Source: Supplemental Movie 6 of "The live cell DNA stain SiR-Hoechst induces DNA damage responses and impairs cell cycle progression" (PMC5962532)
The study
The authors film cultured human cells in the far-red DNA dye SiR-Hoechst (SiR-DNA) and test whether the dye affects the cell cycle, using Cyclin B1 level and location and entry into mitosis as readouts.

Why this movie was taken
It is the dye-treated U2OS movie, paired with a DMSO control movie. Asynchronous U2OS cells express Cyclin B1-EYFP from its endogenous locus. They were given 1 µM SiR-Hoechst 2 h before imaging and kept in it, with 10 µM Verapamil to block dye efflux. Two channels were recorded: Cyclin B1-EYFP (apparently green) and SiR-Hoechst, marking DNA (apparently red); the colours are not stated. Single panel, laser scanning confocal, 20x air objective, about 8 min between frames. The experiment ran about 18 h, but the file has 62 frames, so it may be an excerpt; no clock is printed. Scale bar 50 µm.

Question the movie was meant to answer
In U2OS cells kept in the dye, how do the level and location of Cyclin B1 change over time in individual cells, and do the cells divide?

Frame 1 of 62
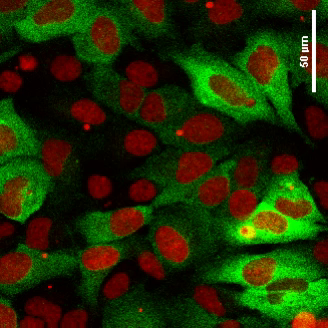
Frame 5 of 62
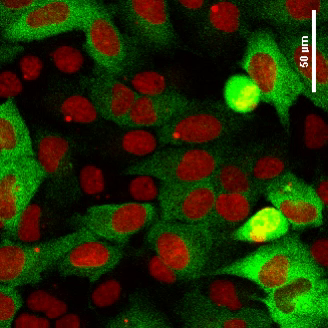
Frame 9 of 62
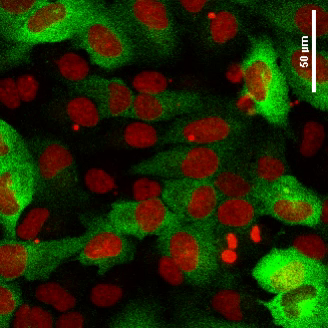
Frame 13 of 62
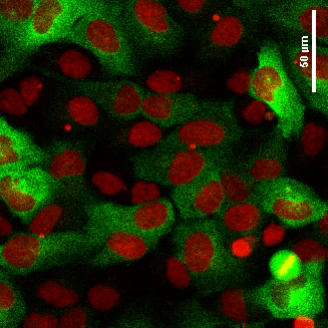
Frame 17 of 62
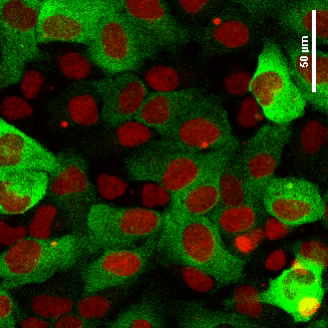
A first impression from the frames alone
Prolonged G2 with graded, partly reversed nuclear entry of Cyclin B1, then a normal-looking mitosis. Seen: this cell is among the richest in Cyclin B1 from the start but stays undivided for about 7.5 h. Its nucleus gains cyclin over several intervals around frames 37-43, stops or falls slightly by frames 46-51, gains again around frames 56-58, then the cell rounds and forms a plate (frames 60-62). Most other cells flood the nucleus within one or two intervals. Established: Cdk1 activation is normally switch-like, and p53-proficient cells with G2 damage can hold Cyclin B1 in the nucleus and then destroy it. Inference: the cell may have hovered near the Cdk1 threshold, for example under mild dye-induced checkpoint signalling, and then recovered instead of leaving the cycle. The focal plane or cytoplasm lying over the nucleus could mimic part of the graded gain.

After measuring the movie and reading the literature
Dye-treated cell delays, then enters mitosis
One cell in the DNA dye carries a very high level of the division protein Cyclin B1 for hours before entering mitosis, which the paper already reports for such cells; a lasting retreat of the protein from the nucleus is not found, and its gradual nuclear rise is also seen in untreated cells.

What cannot be settled comes first. The movie holds no damage or kinase marker, the cytoplasm is clipped and there is no z-stack, so neither the cause of the wait nor a true nuclear/cytoplasm ratio can be tested.

The wait is real in one cell. The upper-right cell is intermediate in Cyclin B1 at frame 1, brightens to near the display ceiling by about frame 19, and floods its nucleus only at frame 59, with a plate at frames 61-62. Two other treated cells, G and I, are also bright for most of the hour and a half before entry. Seven of seven scored DMSO cells are not, but an eighth, the brightest, is bright for all nine frames recorded before it floods. The contrast with DMSO is therefore suggestive, not clean.

The graded nuclear gain is ordinary. A rise of more than 15% over baseline starts 4 frames before flooding in this cell, 5-8 frames before in eight of eight other treated cells, and 4-7 before in seven of seven DMSO cells.

The reversal is not confirmed. In frames 42-43 a bright wedge lies over the lower-left edge of the nucleus and then leaves; the neighbour shows a similar one. The wedge is not the whole story: the opposite quadrant also rises and falls by about 15%, and the whole nucleus bumps again at frame 48. Both bumps are brief. From frame 44 to 54 the signal drifts up, not down, and other cells show dips of 7-33%.

The final ramp looked unusual: 4 frames from 150 to 240 grey units, against 1-2 in 16 of 16 other cells. Measured as a fraction of the remaining rise, three of those 16 match or exceed it, and from half-way it is the same as others. A high starting level explains much of it.

The best reading is a G2-delayed cell that went on making Cyclin B1 and then entered mitosis. The paper states that Cyclin B1 accumulates longer in the cytoplasm of dye-treated U2OS cells, that fewer enter mitosis, and that mitosis itself is not longer, with a small γH2AX rise and a modelled delay. Fig 3 concerns RPE1 only. In damage-prolonged G2, U2OS and RPE1 cells are already known to go on producing Cyclin B1, and Cdk1 activity rises gradually in G2. What remains is an unplotted trace from one cell. Unclipped five-plane stacks from all entering cells would decide whether the ramp is truly slower.

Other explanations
1. True hovering at the Cdk1 threshold with nuclear retreat. FOR: target-only rise at f36-37 (+20%, other cells -3%), whole-nucleus bumps at f43 and f48. AGAINST: each bump lasts a few frames, no net fall f44-54. Cdk1 activity untested. Probability 0.05.
2. A genuinely slowed final import ramp. FOR: 4 frames against 1-2 in 16 of 16 other cells by fixed grey level; all quadrants rise together f55-58. AGAINST: by fraction of remaining rise the target (3) is matched or exceeded by 3 of 16 cells (I, G, dK), and from half-way it equals others (2 against 1-2). Clipping at 252 hides the true top. Probability 0.07.
3. All nuclear gain is optical. FOR: wedge, and nuclear signal tracks bright cytoplasm. AGAINST: nucleus rises in all quadrants f55-58 while the ring is flat, though clipped. Probability 0.1 as sole cause; a partial contribution is likely.
4. Natural long G2 without a dye effect. FOR: DMSO cell dD. Probability 0.3 for this cell.
5. Whole-field brightness or focus changes. At f44-45 other cells rise 22-35% and the target does not, so single-frame steps in any cell are weak evidence.

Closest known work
PMC5962532 (source, opened): same movie, same longer cytoplasmic accumulation and G2 delay, same entry into mitosis. Not plotted: single-cell nuclear kinetics.
PMC7564076 (opened, passages), nearest outside paper: U2OS and RPE1 with endogenous Cyclin B1-YFP keep producing Cyclin B1 during damage-prolonged G2 and enter mitosis with more of it; PLK1 activity recovers slowly, up to 15 h. Differs: neocarzinostatin, population means.
PMC12008674 (opened, passages): Cdk1 activity rises gradually through G2, then steeply; U2OS Cyclin B1-YFP cells used. Weakens the 'switch only' premise. Differs: no dye.
PMC5418196 (opened, passages): damage-driven nuclear Cyclin B1 then degradation and exit. Differs: this cell enters mitosis.
Left as new: only an unplotted single-cell trace; no new behaviour is established.

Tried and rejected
Red-to-green bleed (1.5 units; rejected). Ring median as cytoplasm (clipped; censored fit used, still approximate). My first account that the f43 peak was the wedge alone: the upper-right quadrant also bumps, so narrowed. My first statement that cell K ramps nearly as slowly: on grey-level thresholds K takes 1-2 frames, withdrawn. Cells not scored: E and H (tracking, scale bar), dD (fixed disk crosses a curved nucleus), dF (track lost), dJ (never reached threshold), A has no baseline. The two bright undivided cells were seen, not measured.

